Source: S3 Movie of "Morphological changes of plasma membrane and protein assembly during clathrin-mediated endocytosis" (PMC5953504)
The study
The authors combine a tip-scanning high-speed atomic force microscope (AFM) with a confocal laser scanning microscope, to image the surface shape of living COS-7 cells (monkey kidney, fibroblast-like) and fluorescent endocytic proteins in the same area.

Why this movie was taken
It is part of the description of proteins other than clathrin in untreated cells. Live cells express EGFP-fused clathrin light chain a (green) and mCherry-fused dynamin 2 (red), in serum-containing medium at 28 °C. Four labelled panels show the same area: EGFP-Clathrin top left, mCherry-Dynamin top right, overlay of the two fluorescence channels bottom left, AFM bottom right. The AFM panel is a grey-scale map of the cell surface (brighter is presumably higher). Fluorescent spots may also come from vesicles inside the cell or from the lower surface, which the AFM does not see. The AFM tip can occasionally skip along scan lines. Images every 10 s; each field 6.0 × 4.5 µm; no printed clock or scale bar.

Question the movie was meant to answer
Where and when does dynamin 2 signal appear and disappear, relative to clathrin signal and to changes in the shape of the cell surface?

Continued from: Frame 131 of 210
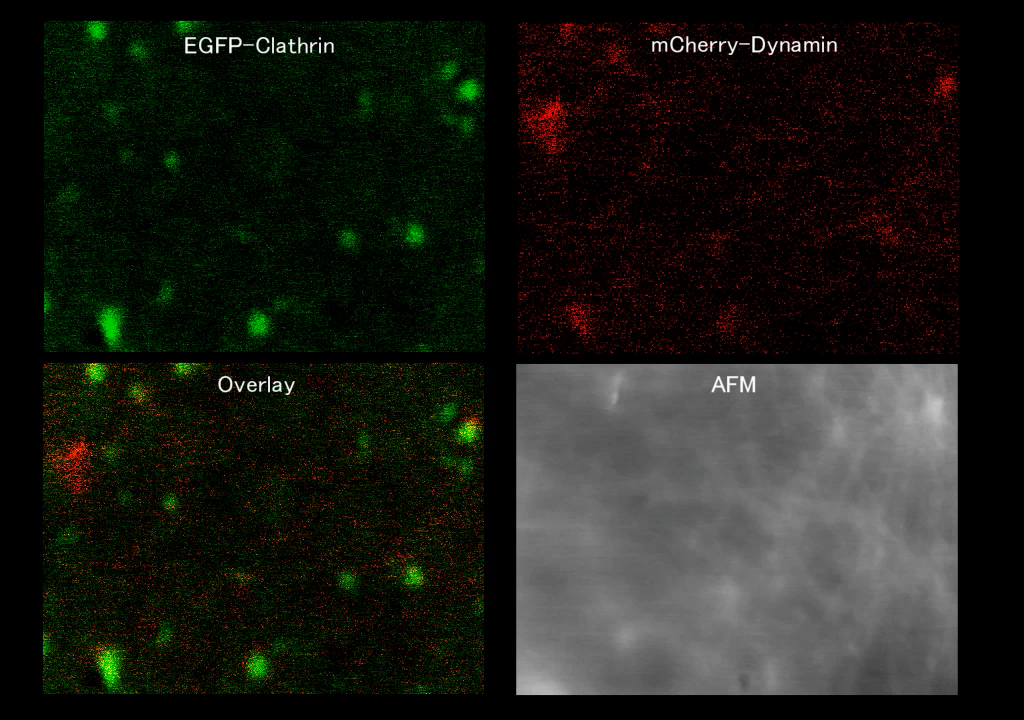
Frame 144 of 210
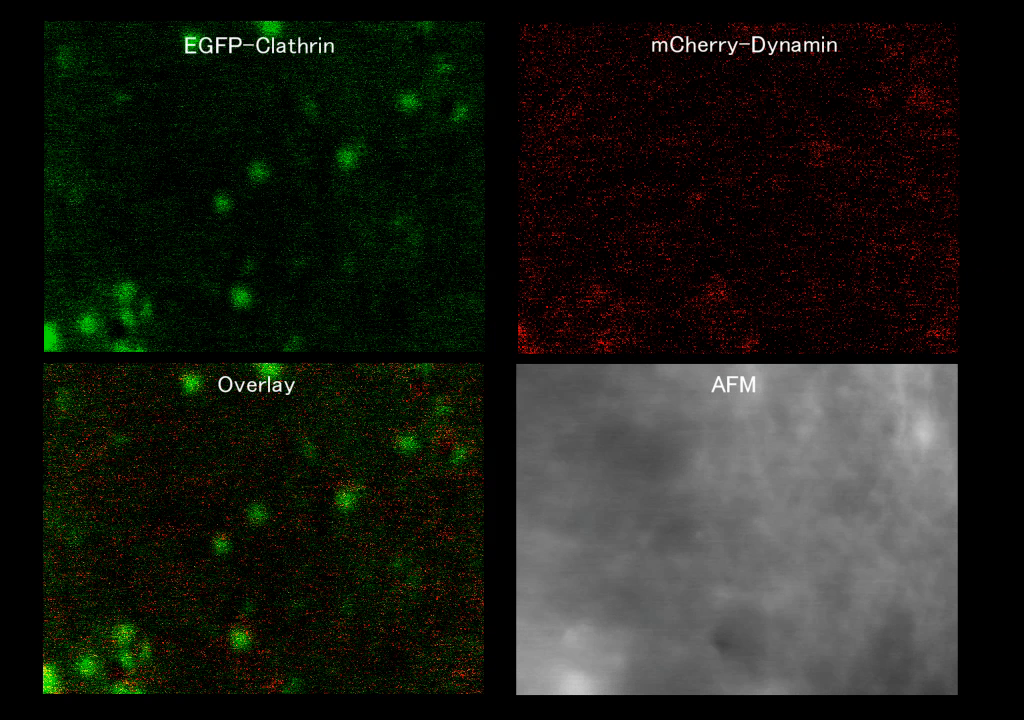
Clathrin pits are completing closure and new coats are filling the cleared membrane. The bottom-central pit closed as expected: a swelling replaced its opening with only faint dynamin 2, and its clathrin was gone within 20 s. At lower left, an opening lasted at least 20 s; dynamin then marked the coat, and within 20 s the opening disappeared and clathrin dropped.

The far-left dynamin patch now looks less like an unrelated internal structure: as it dispersed, two coats strengthened at its edge. One gained dynamin and vanished within 20–30 s. Its neighbour later flashed strongly, kept its clathrin about 20 s, then lost it, consistent with uncoating after scission. The upper protrusion subsided as its weak coat vanished, so it may have been pit-linked actin rather than an independent ruffle.

Two weaker coats, at upper left and near the centre, disappeared after swellings with only weak dynamin, so a strong visible burst is not universal. A central pit below several new coats has widened and now carries weak dynamin, probably nearing closure.

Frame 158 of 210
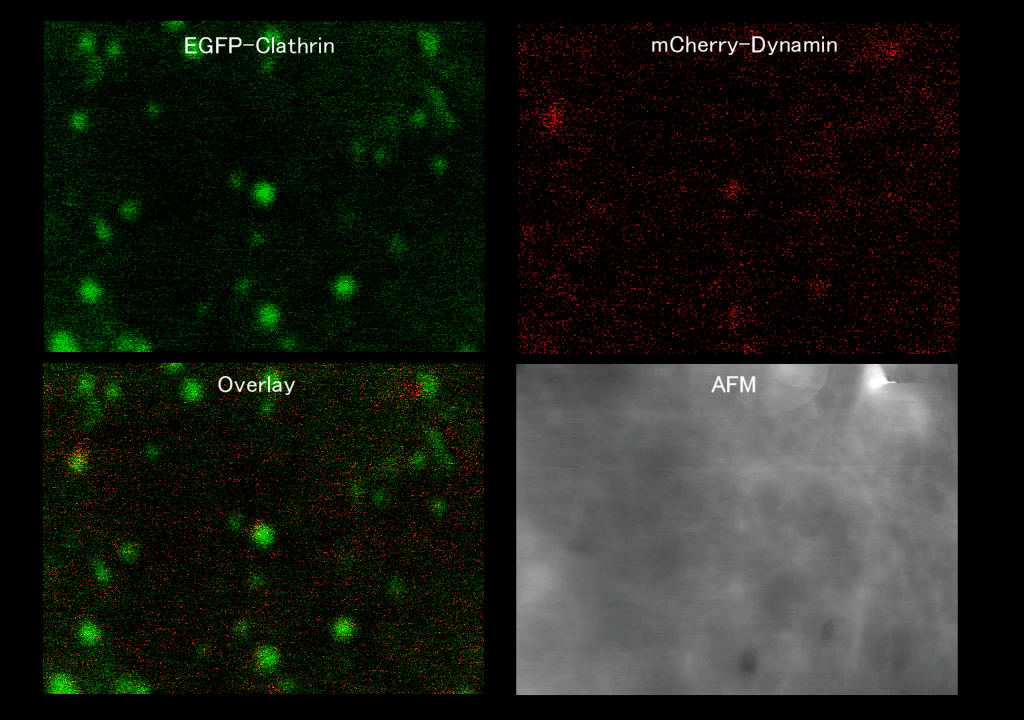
The central pit closed as predicted. Its opening remained while dynamin 2 marked the coat, then a small swelling replaced it within 30 s while clathrin was still strong, and the coat disappeared 10–20 s later. A weak neighbouring coat then strengthened, flashed with dynamin beside a sharp swelling and lost most of its clathrin within 20 s, again fitting scission and uncoating.

Uncoating was slower at the strong upper-right coat. Its dynamin faded gradually over about 30–40 s after the peak, clathrin stayed strong through most of that time, then was mostly lost within about 20 s. The adjoining coat carried dynamin twice before dimming, so the first recruitment may not have completed scission.

Two lower coats have matured beside small openings and now carry weak dynamin, so their closing bursts are probably near. The long-lived central coat has also recruited dynamin, though no clear opening is visible there. At upper right, a tall fold has risen with diffuse dynamin near it, probably another ruffle, although a nearby coat keeps a pit contribution possible.

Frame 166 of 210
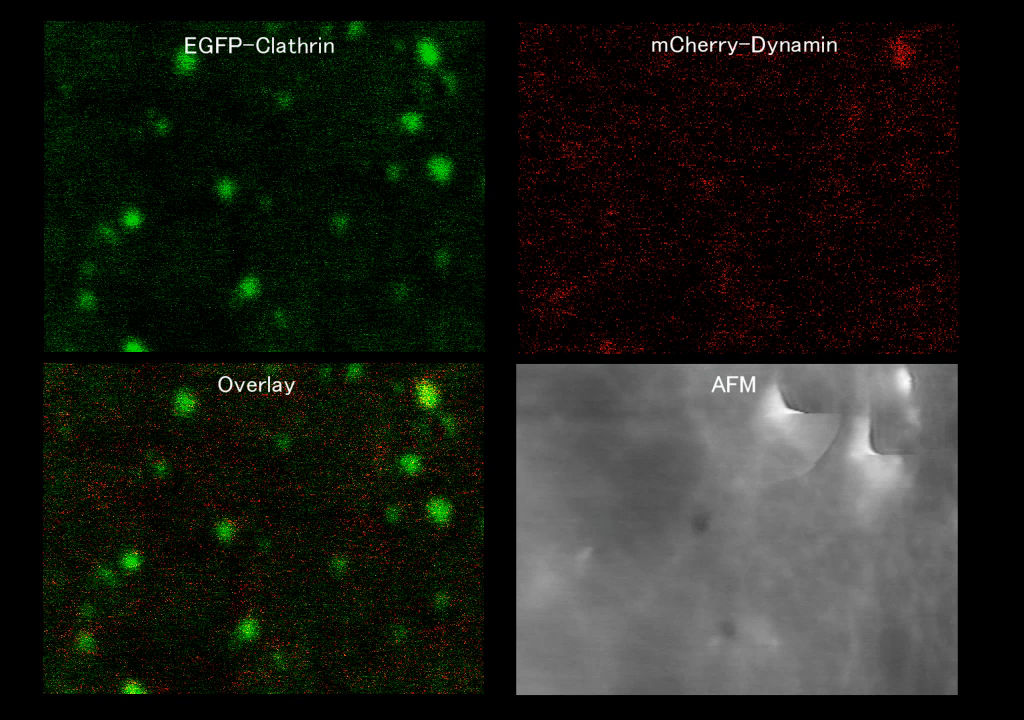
The two lower pits completed their expected closure. At the right-hand one, dynamin 2 flashed, and within about 20 s both the opening and the clathrin were gone. Its neighbour stayed open roughly 50 s longer; a small swelling then replaced the opening beside diffuse dynamin while clathrin was still strong, and the coat was lost within another 10 s. Waiting time varies, but the final steps are quick.

The long-lived central coat peaked in dynamin, which disappeared while clathrin was still strong. Clathrin then fell sharply over about 10 s and was nearly gone 20 s later, consistent with uncoating after scission. Its weak neighbour meanwhile grew, and an opening appeared there, so it is probably a maturing pit. A second small pit has opened beside a strengthening lower coat.

At left, a small opening gave way to a swelling with only faint dynamin; clathrin remains, so uncoating probably lies ahead. Two tall folds now extend at upper right, probably ruffles exaggerated by tip skipping, while the nearby edge coat has newly recruited dynamin.

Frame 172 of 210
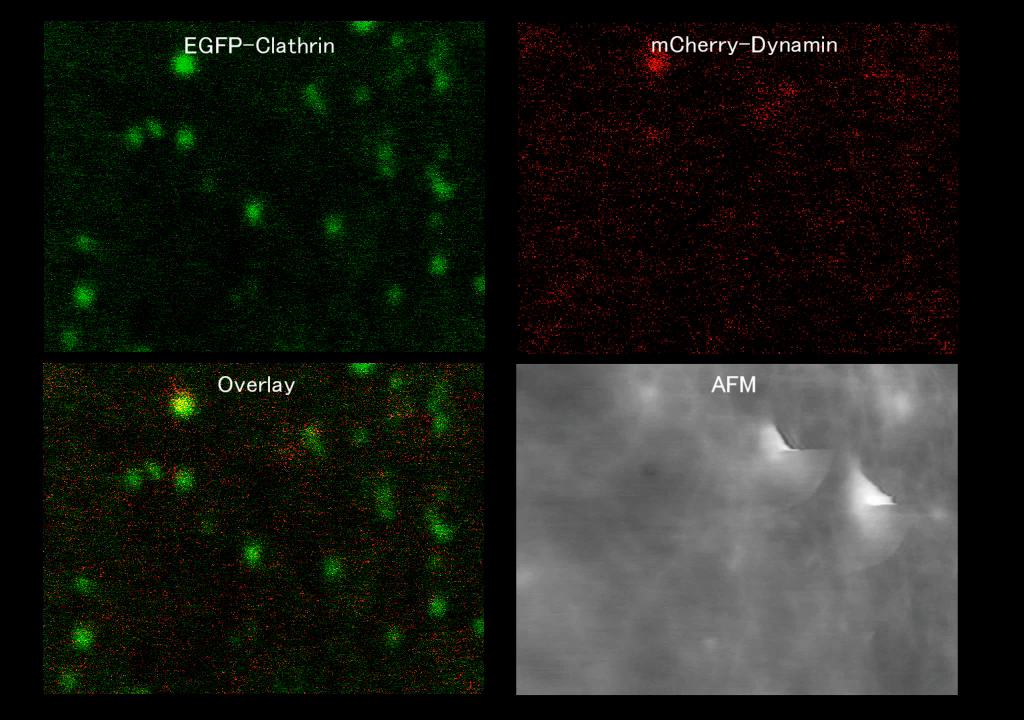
Both waiting central pits closed and uncoated in order. Dynamin 2 marked their coats as the lower opening disappeared and the upper one shrank to almost nothing; small swellings stood beside both coats 10 s later. The lower coat, already losing dynamin, then vanished within another 10 s. The upper kept dynamin about 10 s longer, then dimmed as dynamin left, and its remnant vanished 10 s later. A neighbouring coat has since strengthened.

The left-hand coat that swelled with faint dynamin has gone, as expected. The edge and strong right-hand coats also declined after dynamin bursts. Dynamin now peaks on the top-left coat beside a swelling, so uncoating is probably near.

Among three young upper-left coats, one opened a pit within roughly 30 s of appearing and shows very faint dynamin.

The two tall folds moved together by over half a micrometre while persistent coats barely shifted, supporting migrating ruffles. Diffuse dynamin near one may be actin-linked, although weak clathrin lies nearby.

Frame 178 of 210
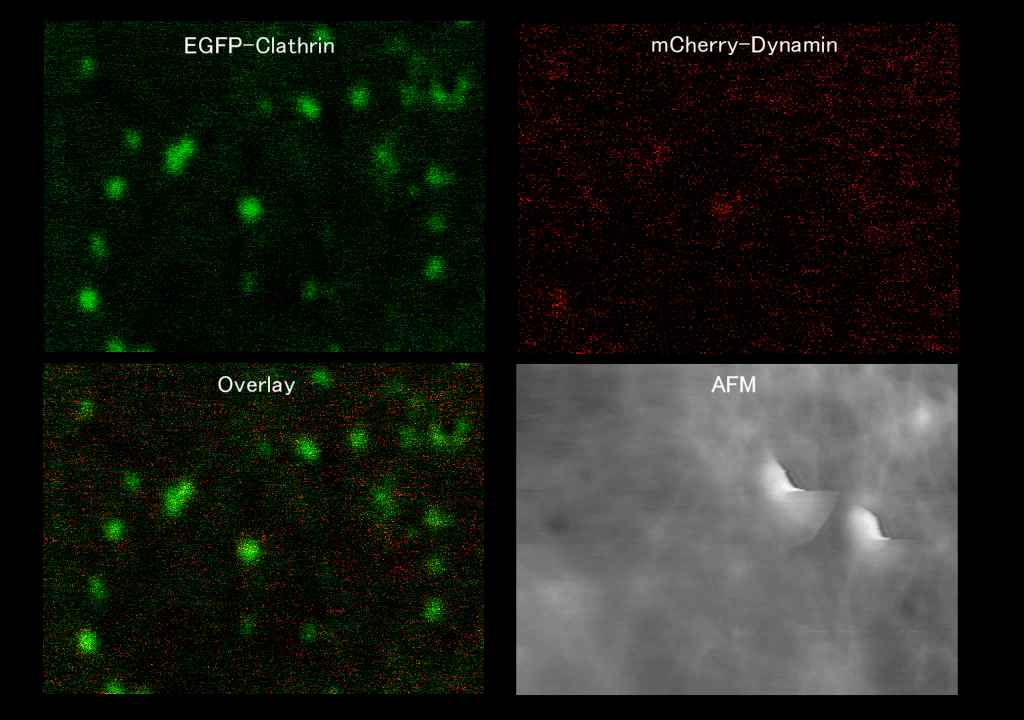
Clathrin pits are finishing while new ones open on the left. As predicted, the top-left coat vanished within about 20 s of its dynamin 2 peak, and its swelling subsided. Right of centre, a sharp swelling rose before dynamin was clear on the coat and lasted through the flash; clathrin was gone about 20 s later. The lower-right coat also flashed, but kept its clathrin roughly 30 s, so uncoating lags vary.

The young upper-left pit stayed open about 30 s, then its opening disappeared without an obvious dynamin burst. Its coat now forms an elongated assembly with a neighbour and carries only weak dynamin. Two coats farther left lie beside small openings. Dynamin is gathering on the strong central and lower-left coats, probably approaching scission.

At upper right, clathrin has formed a curved array, probably clustered coats or an endosome. Diffuse dynamin accompanied a broad swelling nearby, then faded as it narrowed. The paired folds advanced another half micrometre, consistent with migrating ruffles.

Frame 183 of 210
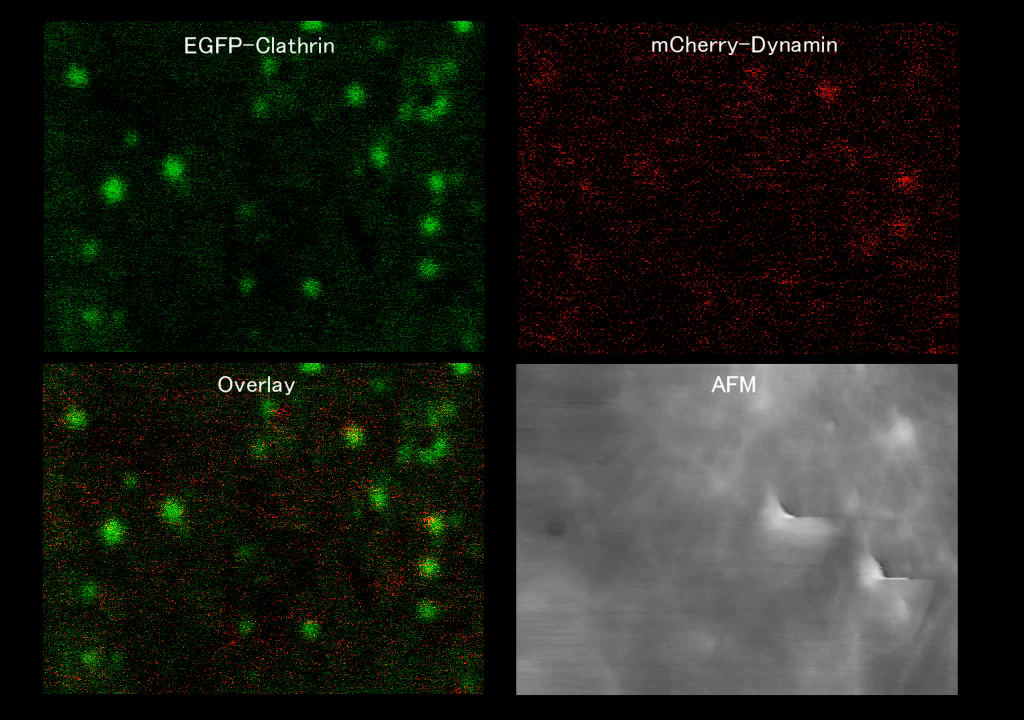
The two predicted scissions have probably occurred. At lower left, dynamin 2 peaked for about 20 s and faded while clathrin stayed strong, then most of the coat was lost within 10 s. The long-lived central coat dimmed as its dynamin left and is now almost gone, and a top coat vanished about 20 s after its flash.

Openings again gave way to swellings as dynamin gathered, at an upper-left pit, whose coat then faded, and at the lower-right pit, whose clathrin remains, so uncoating is probably near. The other left-hand pit has stayed open at least 50 s while its coat strengthened, with only faint dynamin. Dynamin now marks an upper-right coat and two coats on the right.

The curved clathrin array briefly closed into a ring around a persistent swelling, then reopened into an arc with separate patches beside it. Its match to the swelling favours clathrin around the base of a surface protrusion, but it rearranges within 10–20 s, faster than single coats assemble here, so an endosome just beneath remains possible.

Both folds advanced roughly 0.4–0.7 µm; faint dynamin without clear clathrin near the lower one fits ruffle actin.

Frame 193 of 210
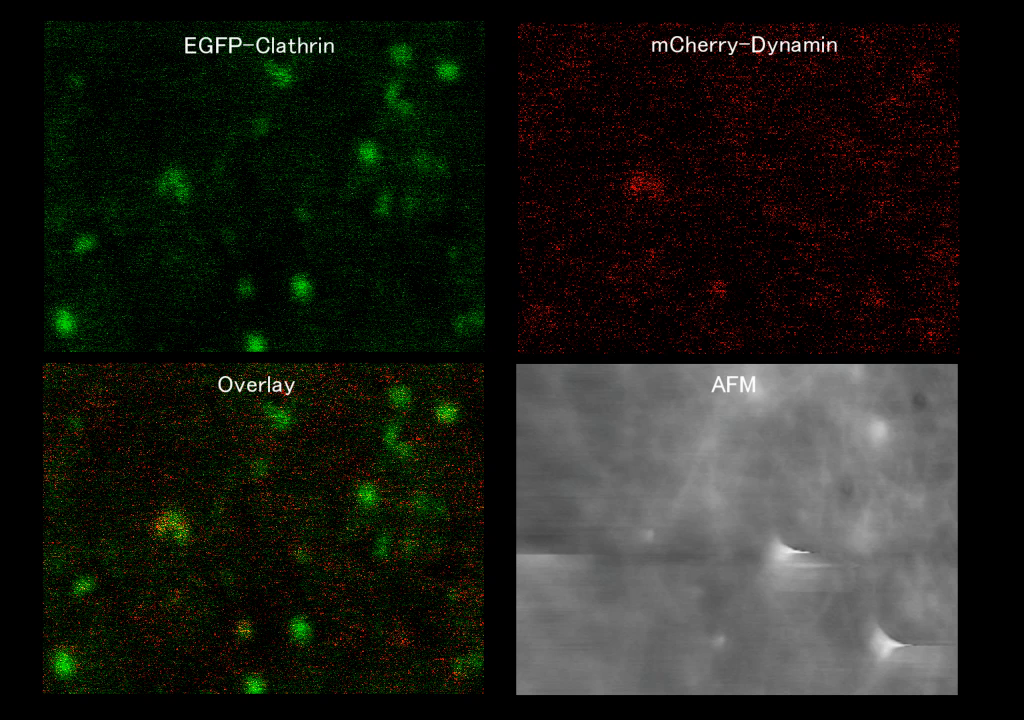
Membrane uptake continues in the established order, clearest at an upper-middle pit: it opened for about 20 s, dynamin 2 then gathered and the opening sealed while clathrin stayed strong, and most of the coat was lost within another 20 s. The long-open left-hand pit also finished: its opening had faded as dynamin appeared, and its clathrin vanished within 20 s. The right-hand coats, including the lower-right one expected to uncoat, cleared within 50 s.

The strong left-of-centre coat differs. Dynamin peaked with a sharp swelling, and about 20 s later clathrin fell by roughly half and spread into an arc. Weaker dynamin has lingered along that arc for about 50 s instead of leaving. Probably one of several adjoining pits has been cut and others are still maturing, although slow release from one larger coat is possible.

A lower central coat swelled before dynamin became clear and should soon uncoat. The upper-right pit has stayed open for about 30 s and now carries faint dynamin, so closure is probably near. The shrinking ruffles advanced another 0.5–0.9 µm, independently of the pits.

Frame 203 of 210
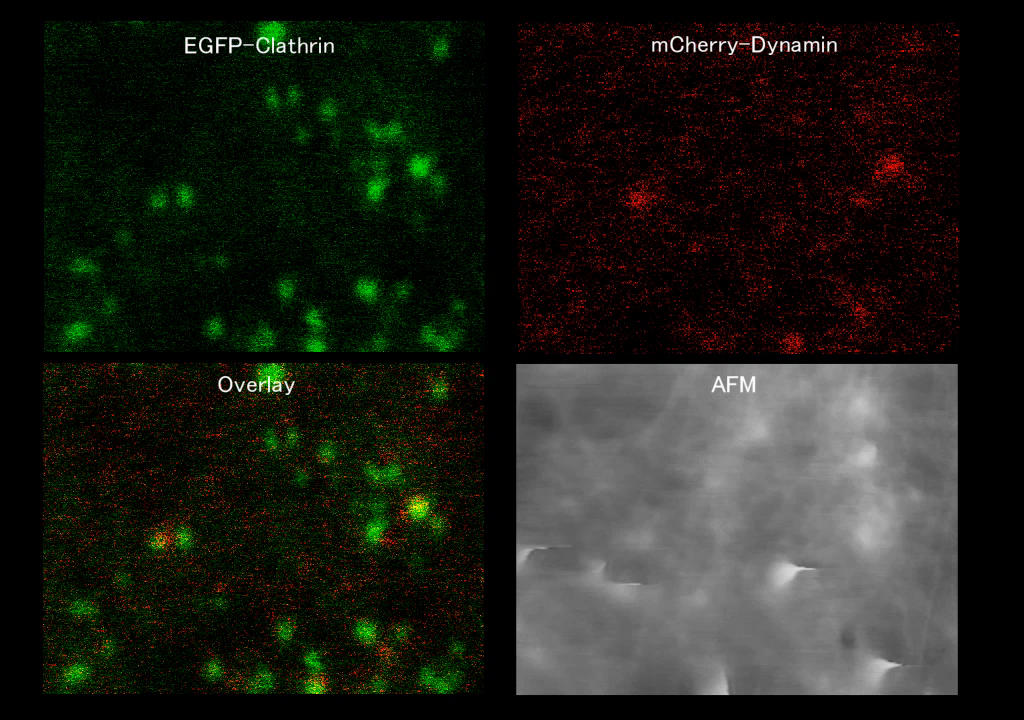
Pits are finishing in the familiar order. Dynamin 2 flashed on the upper-right coat as its opening vanished; a small swelling followed, and clathrin was gone within 30 s. The coat right of centre gave the clearest case: its pit, already open for more than a minute with little dynamin, closed as dynamin rose and flashed, and the coat was lost within another 20 s.

The left-of-centre arc compacted, took another dynamin burst, then dimmed into two spots with dynamin on one, favouring adjoining pits cut in turn.

The lower central coat uncoated as expected, but its swelling grew into a tall fold that moved about half a micrometre, so it was probably a nascent ruffle rather than a closure bulge. New folds have also risen at left.

Many new coats have assembled below. One opened a pit within about a minute, with diffuse dynamin nearby. A strengthened right-hand coat now carries strong dynamin beside a broad swelling, so uncoating is probably next.

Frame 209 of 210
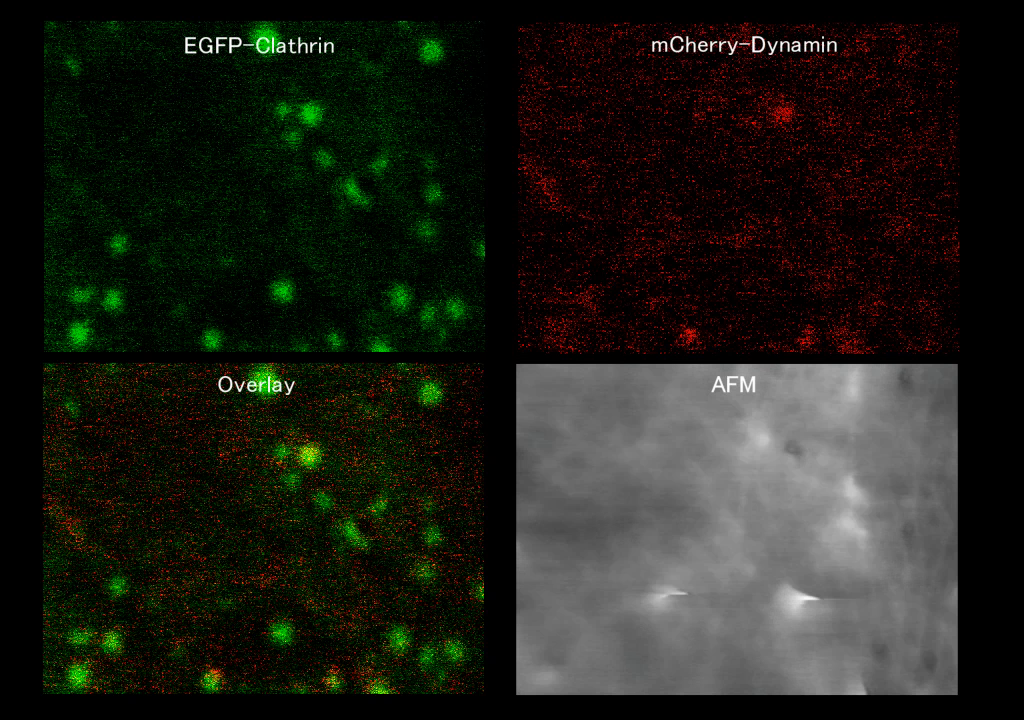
Dynamin 2 again comes and goes between the open stage of a pit and its uncoating. The lower-right coat shows the full order: its opening lasted until dynamin peaked, a small swelling rose about 10 s later while clathrin was still strong, and the coat was gone within another 20 s. The right-hand coat also uncoated as predicted, losing most of its clathrin within 20 s.

The left-of-centre pair separated in time. The spot without fresh dynamin vanished first, and its partner kept its clathrin for about 20 s after dynamin faded, then disappeared within 10 s. Adjoining pits fit best.

Dynamin now peaks on the strengthened upper-middle coat while its opening, visible for at least 30 s, remains, so the sealing is probably imminent. Several right-hand coats have small openings with little dynamin, probably earlier stages.

A single brief dynamin spot without matching clathrin appeared at the more central of the two tall folds still in view, but not clearly at the left-hand one. It fits an actin-linked pool separate from scission, though one brief spot is weak evidence.

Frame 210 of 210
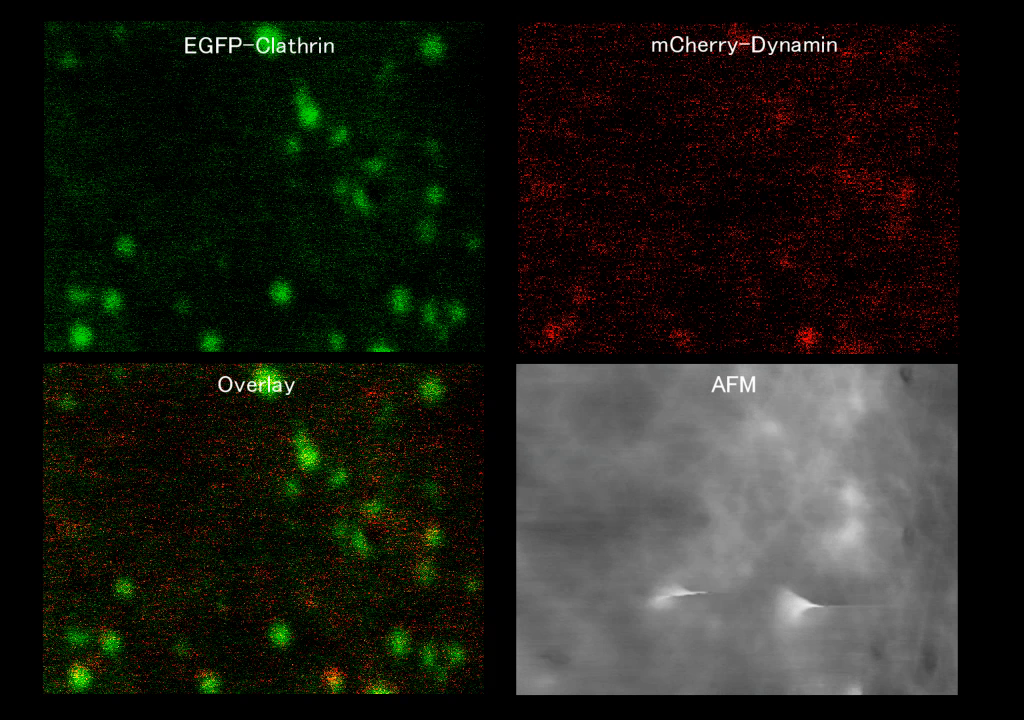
The upper-middle pit sealed as expected. Within 10 s of its dynamin 2 peak its opening disappeared, and dynamin fell to a faint trace while clathrin stayed strong. Closure and dynamin loss therefore come before uncoating here too. Scission has probably happened or is very near, but the movie ends before the coat's loss could confirm it, and no distinct new swelling marks this closure.

Other pits remain staggered. Below, dynamin has faded on one coat that keeps its clathrin, so it may be about to uncoat, while dynamin has strengthened on a modest coat to its right and on the strong lower-left coat. A right-hand coat is gaining dynamin while a small opening beside it persists, fitting recruitment that begins before closure.

Both tall folds persist with little dynamin now, so any ruffle-linked recruitment there was brief. Overall, dynamin usually gathers late in the open stage, peaks around sealing and leaves before or with clathrin, though some coats show only weak bursts or repeated ones.

